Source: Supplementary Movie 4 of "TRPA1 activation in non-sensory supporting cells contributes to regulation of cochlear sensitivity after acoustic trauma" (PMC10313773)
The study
The authors ask what the ion channel TRPA1 does in the mouse cochlea, using calcium imaging, patch clamp, bright-field imaging and hearing tests in wild-type and TRPA1-deficient mice.

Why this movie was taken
To look at cells of the organ of Corti while a TRPA1 agonist is applied. The tissue is a living wild-type cochlear explant at room temperature; the movie legend gives its age as P6, but the related figure says P3-P4. 200 µM 4-hydroxynonenal (4-HNE), a lipid peroxidation product, is delivered by a brief puff from a pipette; a white arrow should mark the puff's position, direction and duration. The agonist could reach the basolateral membrane of the outer hair cells. Single bright-field (DIC) view, no fluorescent marker. The focal plane is close to the feet of the pillar cells. Possible labels: IPC, inner pillar cells; OPC, outer pillar cells; OHC, outer hair cells. Field 84 x 84 µm; playback 40 times real speed; frame interval not stated.

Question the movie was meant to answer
Does the shape or position of any cells change during the recording, and if so, which cells, when and how?

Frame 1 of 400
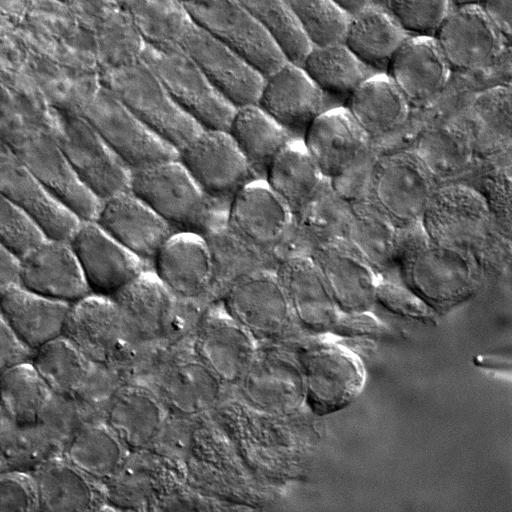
This explant exposes the deep part of a neonatal organ of Corti, where outer hair cells amplify sound-driven vibration in the mature ear and pillar and Deiters' cells hold them in place. Pillar cells are stiffened by microtubule and actin bundles and will eventually frame the tunnel of Corti, which is normally still closed at this age. With no labels in this frame, I assign cells by position: the parallel, elongated cells are probably inner pillar cells near their feet, and the polygonal cells capping their ends outer pillar cells. The rounded profiles beyond are probably outer hair cell bases and Deiters' cells, with other supporting cells toward the torn edge.

The experiment tests whether 4-HNE, a product of oxidative damage, changes cell shape. It is known to open TRPA1, a calcium-permeable cation channel, by modifying its cysteines. The pipette tip sits in a cell-free gap, probably opened to expose basolateral membranes normally shielded by tight junctions.

No puff is marked yet, so I take this as baseline. The pillar cells are closely packed with smooth borders, and many rounded cells show distinct nuclei, suggesting largely intact tissue. Some cells at the cut edge bulge or look granular, probably from dissection, so later change must be judged against this. One frame cannot show movement.

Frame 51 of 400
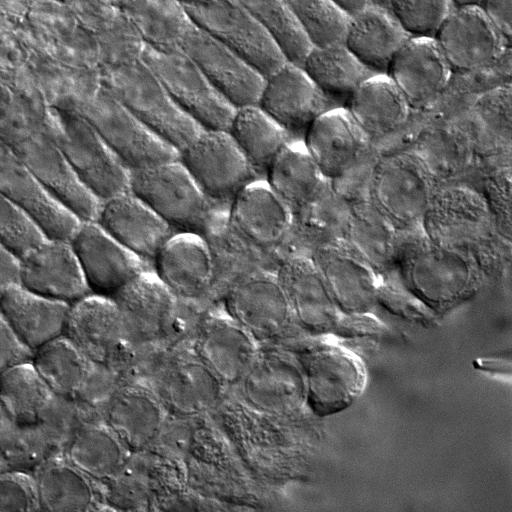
The organ of Corti holds its overall shape over this interval, with no row-wide contraction, swelling or cell displacement. The presumed inner and outer pillar cells keep their outlines and mutual contacts, and the rounded cells nearest the pipette keep their size and clear nuclear borders. The bulging cell at the cut edge has not visibly swollen further, so whatever damage dissection caused there is not progressing quickly.

The one local event is small: around frame 20, two neighbouring outer pillar cells at one end of the row shift briefly at their borders, by less than 0.1 µm, while the rest of the row and the rounded cells beside it stay still. A focus or stage shift would touch the whole field, so this is probably a weak spontaneous movement of those cells, although it lies near the limit of detection.

I see no puff marker, so this still reads as baseline. Slower differences, such as those in the slender cell at the torn edge, fit a gradual drift of the whole tissue. A real response should exceed that drift and deform cells relative to their neighbours.

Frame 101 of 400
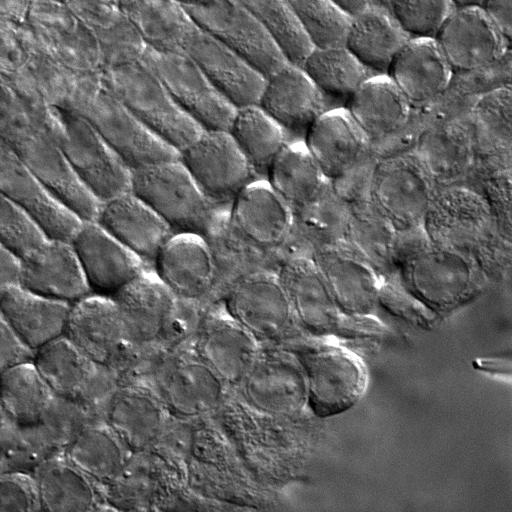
The organ of Corti stays mechanically quiet, with no contraction, swelling or sliding of cells that stands out from baseline. The presumed inner and outer pillar cells keep their lengths, widths and shared borders, and the rounded cells behind the torn edge hold their places, including the bulging one nearest the pipette. Its steady size suggests it is still controlling its volume, although its membrane may already be weakened.

The nuclear borders of several rounded cells look a little crisper, more rounded profiles show beyond the inner pillar cells, and a few refractile granules appear among the presumed outer hair cell and Deiters' cell profiles. Because these changes are gradual and spread across unrelated cells while cell outlines hardly move, they fit slow focus drift with a slight drift of the whole tissue rather than a cell response.

No puff is marked yet, so this steadiness says nothing about 4-HNE sensitivity. It gives a quiet reference for the pillar cells, but one quiet stretch does not rule out spontaneous movement.

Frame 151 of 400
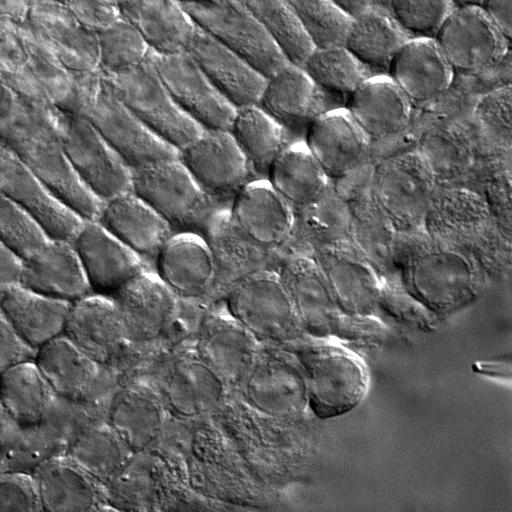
The outer pillar cells contract on their own in this interval, before any puff. Around frame 108, a few cells at one end of the row draw their lateral edges in by about 0.2-0.3 µm. Around frames 136-144, nearly the whole row moves: outer pillar outlines shift toward the inner pillar cells, dark gaps widen between them and the rounded cells beside them, and in one cell the lateral edge retreats about 0.75 µm and stays in. Texture in the epithelium medial to the pillars changes at the same time.

A focus step alone explains this poorly. It unfolds over several frames rather than one, and the rounded cells, presumably the first row of outer hair cells, the granular profiles beyond them and the bulging edge cell barely change. The event stops at the border between outer pillar and outer hair cells, as expected if the pillar cells generate or transmit the force. Part of the blurring at the inner pillar cells' medial ends may still come from tissue tilting through the focal plane.

In other work, supporting cells of the nearby Kölliker's organ shrink spontaneously when ATP-driven calcium signals open the chloride channel TMEM16A (PMC8871368). A related signal could act here, through volume loss or contractile filaments, but the movie shows neither. The explant is therefore not a silent background for 4-HNE.

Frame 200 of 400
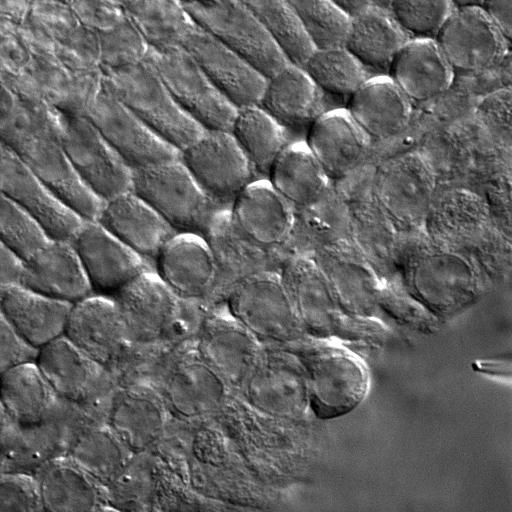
The outer pillar cells slowly relax after the spontaneous contraction near frame 140. No new contraction starts. Instead, lateral edges that had drawn in creep back toward the rounded cells: the most strongly retracted cell regains about half of its 0.75 µm by the end of the interval, and another cell about 0.25 µm. Rapid shortening followed by gradual re-extension fits a calcium-triggered contraction or volume loss that wears off, although calcium is not visible here.

The rounded cells bordering the row keep their size, and the bulging cell at the torn edge keeps its contour, so neither adhesion nor volume control has visibly failed. The medial parts of the inner pillar cells lose crisp borders while rounded profiles emerge beside them; a granular profile and a nucleolus near the torn edge also sharpen, so slow focus drift probably adds to the change.

With still no puff marked, this is baseline activity, and it does not test the response to 4-HNE. It shows that these cells can narrow and recover unaided.

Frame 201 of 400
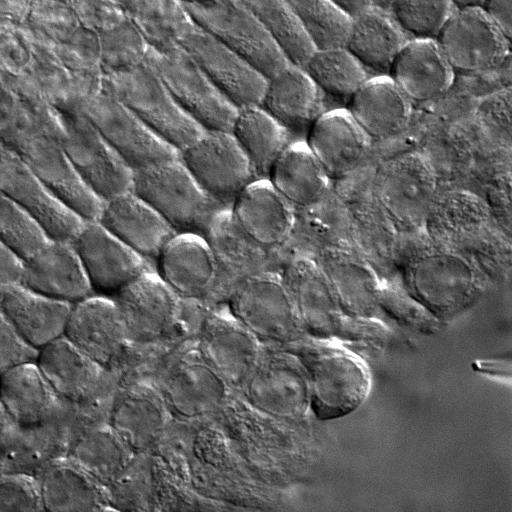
The organ of Corti shows no coordinated contraction or swelling across this single frame step. The presumed inner and outer pillar cells keep their lateral junctions, lengths and neighbours, and the bulging edge cell keeps its contour, so no wave of force passes through the row.

Fine structure nevertheless changes at once in separate places: borders and texture shift at the inner pillar cells' medial ends, granules among the presumed outer hair cells and Deiters' cells rearrange or fade, and the cell nearest the pipette shows a smoother nuclear outline. The pipette looks almost unchanged, so a focus step alone fits less well. A gap or join in the recording is plausible, with organelles and thin cell edges moving slightly during unrecorded time, though this is a guess.

Neither frame marks a puff, so I cannot assign these differences to 4-HNE. Later movement should be compared with this frame, not across the jump.

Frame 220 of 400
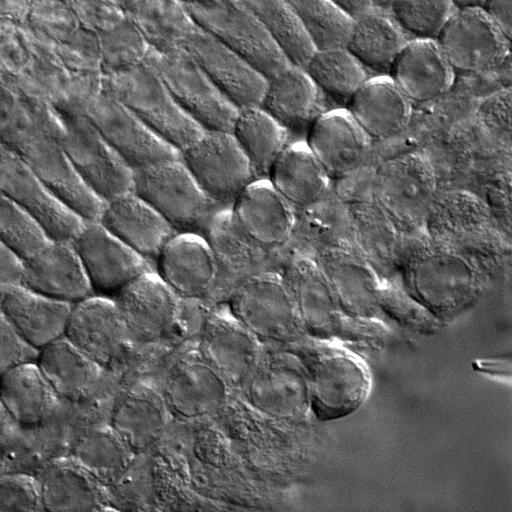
The organ of Corti stays mechanically quiet after the jump at frame 201: the presumed inner and outer pillar cells keep their lengths and contacts, and the rounded cells bordering them neither shift nor swell. The bulging edge cell and the large cell nearest the pipette also hold their contours, so volume control and adhesion appear intact where a puff would probably arrive first.

Only fine structure changes. A nucleolus in one rounded cell beside the pillar row and a small round profile near the torn edge become clearer, while a nucleus beyond the inner pillar cells' medial ends blurs. Such scattered changes, without displaced borders, fit slow focus drift, perhaps with some organelle movement.

Because the jump was not followed by progressive deformation, it looks more like a break in recording than the start of contraction. No puff is marked, so this stability does not yet test the response to 4-HNE.

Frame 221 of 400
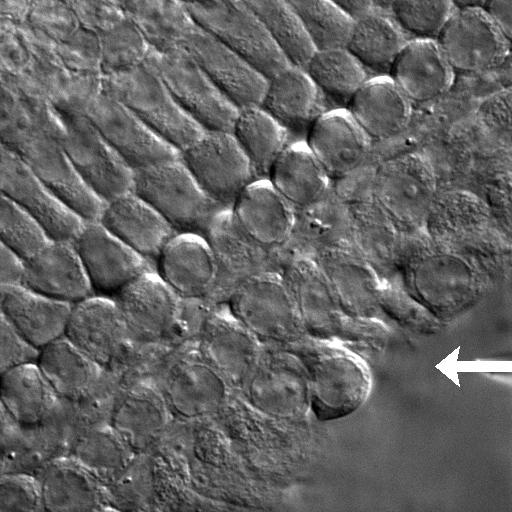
The puff of 4-HNE begins here: the arrow appears over the pipette, aimed at the bulging cell and the torn edge, so the organ of Corti now starts to meet the agonist. No cell has responded in this single frame. The bulging cell and the large nucleated cell beside the jet keep their contours, and the presumed pillar cells keep their shapes and contacts.

Some delay is expected, but how many frames it would span is unknown, because the recording is speeded up and the frame interval is not stated. 4-HNE must cross the gap, spread between cells and modify TRPA1 cysteines, which lie inside the cell; in pancreatic cancer cells 4-HNE crosses the membrane and raises calcium rapidly (PMC10975152). A passive push from the jet should show first and most at the exposed edge, whereas an active response should appear in particular cell types and could outlast the puff.

The marker's onset confirms that the spontaneous contractions near frames 108 and 140, their slow relaxation and the jump at frame 201 all preceded this puff, so 4-HNE did not cause them. Any response has to stand out from that activity.

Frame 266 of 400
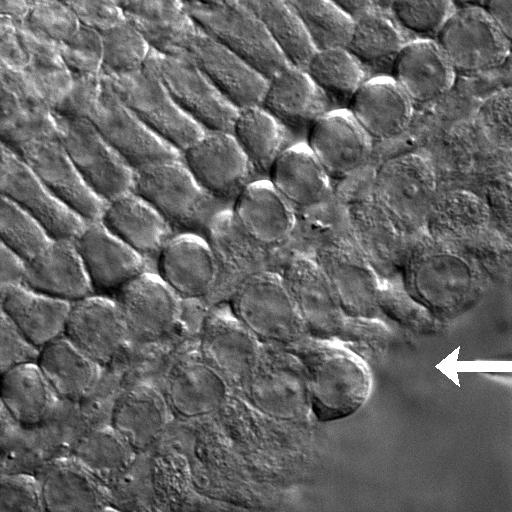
The outer pillar cells begin to contract within about two frames of the puff's onset. The first movement builds from frame 222-223 and peaks near frame 225: most of the row and the lateral ends of the inner pillar cells shift medially by about 0.1-0.2 µm. It is weak at the end of the row that becomes most active next. A second movement, at frames 245-260, narrows the cells more clearly, especially toward that end, where lateral edges draw in by about 0.3-0.7 µm and dark gaps open between the outer pillar cells and the rounded cells beside them.

Those rounded cells, presumably first-row outer hair cells, hold their outlines to within about 0.1 µm, and the bulging edge cell and torn edge do not move with the pillars. A jet push should hit the exposed edge hardest, and a focus shift should alter neighbouring hair cells too, so active narrowing of the pillar cells fits better.

The timing suits 4-HNE opening TRPA1, with calcium entry driving contraction or volume loss, perhaps relayed from other supporting cells. This is a guess, because no calcium or channel activity is visible and the same cells contracted spontaneously before the puff. What differs now is that contractions follow one another before the cells have recovered, so the narrowing adds up.

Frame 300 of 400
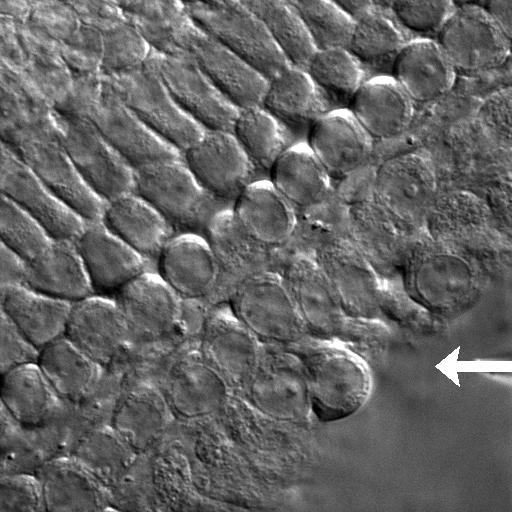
The outer pillar cells contract again while 4-HNE is still being delivered. After a pause, a third movement around frames 286-294 pulls in the lateral edges of several cells toward one end of the row, by about 0.4 µm in the most active cell and 0.15-0.2 µm in its neighbours. The gaps between these cells and the rounded cells beside them widen and their lateral borders sharpen. Cells toward the other end stay nearly still, so the contraction is now local rather than shared by the whole row.

The narrowing is therefore cumulative: the most active cell's edge now lies about 1.1 µm from its position just before the puff, beyond the changes of about 0.3 µm that it showed during baseline. Repeated steps without full recovery would fit ongoing calcium signals that keep restarting contraction or volume loss, although the movie does not show calcium.

The presumed outer hair cells beside the row keep their outlines, and the bulging edge cell neither swells nor collapses. Contact with the agonist alone has thus not deformed the cells closest to the pipette; the shape change belongs to the pillar cells.

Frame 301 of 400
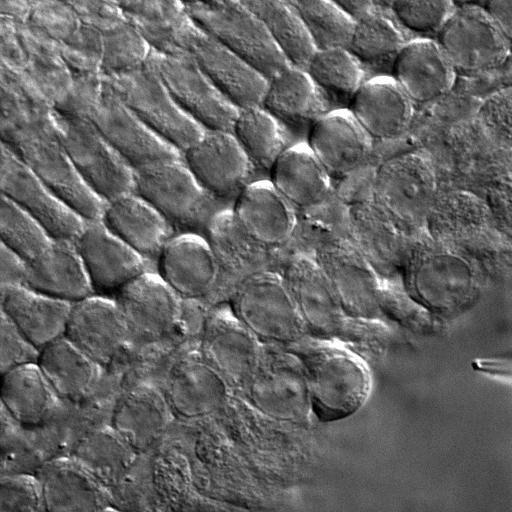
The 4-HNE puff ends here, and the organ of Corti does not recoil as the jet stops. The arrow disappears and exposes the pipette, still in place, while the outer pillar cells keep the narrowed outlines and open gaps built up during the puff. The bulging cell and the large nucleated cell facing the pipette also hold their contours; only fine texture in the frayed edge and inside a few rounded cells shifts, too little to count as a response.

If jet pressure had been holding the pillar cells in that shape, they should start to relax once it stopped, so the lack of immediate rebound weakens a passive push, although one frame could miss slow relaxation.

Delivery has ended, but exposure probably has not: 4-HNE already between the cells must diffuse away, and its bonds to TRPA1 cysteines are known to be covalent (PMC10975152), so channel activity could outlast the puff. Further contractions could therefore still follow.

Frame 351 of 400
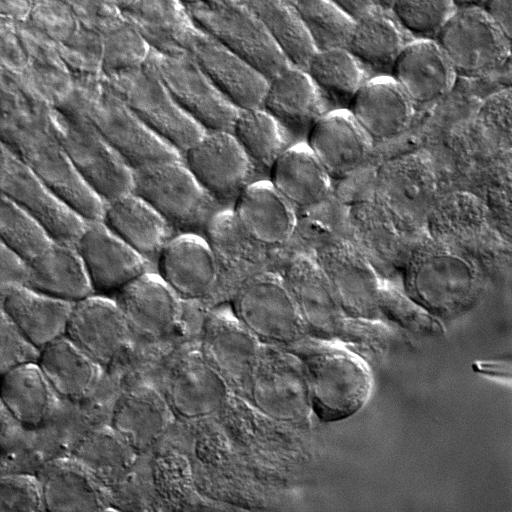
The outer pillar cells keep cycling after 4-HNE delivery stops. From frame 301 to about 318, lateral edges that were most drawn in creep back by about 0.1-0.25 µm, and around frames 320-328 the same part of the row contracts again, pulling the most active edge in by about 0.4 µm. Slow re-extension then begins once more. The presumed outer hair cells beside the row do not share these movements.

A contraction with the jet off cannot be a passive push. It fits lasting TRPA1 activity through covalent modification, or calcium signals that keep circulating among supporting cells once started, but spontaneous activity like that before the puff could contribute. Relaxation between events suggests repeated, reversible contractions rather than one rigid, permanent shortening.

At the torn edge, the slender cell's frayed end gradually gains a smooth, curved outline, first recognisable around frames 310-320 and clear by 331. This could be a small membrane bleb, which forms when membrane detaches from a weakened cortex, or a loose process settling into focus. The bulging cell beside it neither swells nor collapses, so widespread damage is not evident.

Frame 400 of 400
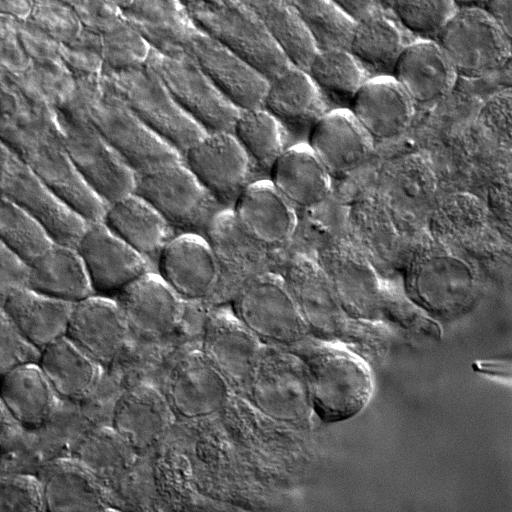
The outer pillar cells relax partly and then contract again as the recording ends. Until about frame 385, their lateral edges creep back toward the presumed outer hair cells, by up to about 0.4 µm in the most active cells, and the gaps between the two rows shrink a little. From about frame 393 a new movement begins toward the same end of the row, and the edges start to draw in once more. The hair cell outlines show no matching change.

Recovery is incomplete: before this last contraction, the most active edge still sits about 0.8 µm inside its position before the puff. A persistent part with repeated reversible contractions on top would fit TRPA1 that stays modified, or calcium activity sustained among supporting cells. Slow tissue drift may add a little.

At the torn edge, the slender cell's process bends into a hooked, brighter rim and draws back slightly without ballooning outward, which weakens the bleb idea from frame 351; a loose or damaged process shifting is likelier.

The pillar cells thus change shape and the hair cells beside them do not. Attributing this to TRPA1 would need calcium signals, vehicle puffs and TRPA1-deficient tissue.

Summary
Pillar cells brace the organ of Corti, while outer hair cells supply amplification. In other work, 4-HNE opens TRPA1 by binding its cysteines covalently (PMC10975152); calcium entry could then drive contraction or volume loss, though this movie shows neither calcium nor channel activity. Before the puff, the outer pillar cells were already active: two cells at one end of the row moved slightly near frame 20, a few at the other end contracted near frame 108, and nearly the whole row contracted near frames 136-144, with one lateral edge retreating about 0.75 µm and then slowly re-extending. A probable break in recording fell between frames 200 and 201. The arrow marks 4-HNE from frame 221 to 300. Outer pillar cells moved within about two frames of its onset, then contracted again at frames 245-260 and 286-294, without full recovery between steps. After the puff they partly re-extended, contracted near frames 320-328, re-extended again, and started another contraction after about frame 393. Cells beside them, presumably first-row outer hair cells, kept their outlines.

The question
Yes. Outer pillar cells narrow: their lateral edges draw in toward the inner pillar cells and gaps open toward the outer hair cells; compare frames 215, 262 and 298. The change starts near frame 222-223 and grows in steps to about 0.4-1.1 µm at the tracked edges by frame 300, most at one end of the row. It partly reverses after the puff and had not fully recovered when the recording ended. The lateral ends of inner pillar cells shift medially by a smaller amount, about 0.1-0.2 µm. Neighbouring outer hair cells change by about 0.1 µm or less, no more than slow drift, and the torn edge and bulging cell do not move with the pillars. That selectivity argues against a jet push or a focus shift. The timing links the response to 4-HNE, but similar contractions occurred spontaneously, and in one cell the earlier one was larger than its response to the puff. Without a vehicle puff or TRPA1-deficient tissue in this movie, TRPA1 cannot be proved as the cause.

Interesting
First, the contractions stop at the border between outer pillar and outer hair cells, although the jet first reaches cells on the hair-cell side. Pillar cells may be more contractile, or may receive a signal relayed by other supporting cells. Confidence is high for the selectivity, low for the cause. Imaging a calcium indicator and a membrane dye together, with gap-junction block and myosin inhibition, would test this.

Second, 4-HNE seems to act on a system that is already active: contractions are quick, relaxations slow, and during the puff they follow too closely for full recovery, so narrowing accumulates. Confidence is moderate, from one recording. Longer baselines, vehicle puffs and TRPA1-deficient tissue would show whether 4-HNE raises the rate or size of events. Blocking TMEM16A, which drives spontaneous shrinkage in Kölliker's organ (PMC8871368), would help separate volume loss from contraction.

Third, the slender edge cell's frayed end gains a smooth rim from about frames 310-331 and is hooked by frame 400. It could be delayed remodelling, mild membrane injury or a loose process settling. The contour change is clear; its cause is not. Membrane and actin labels with a viability dye would separate these.

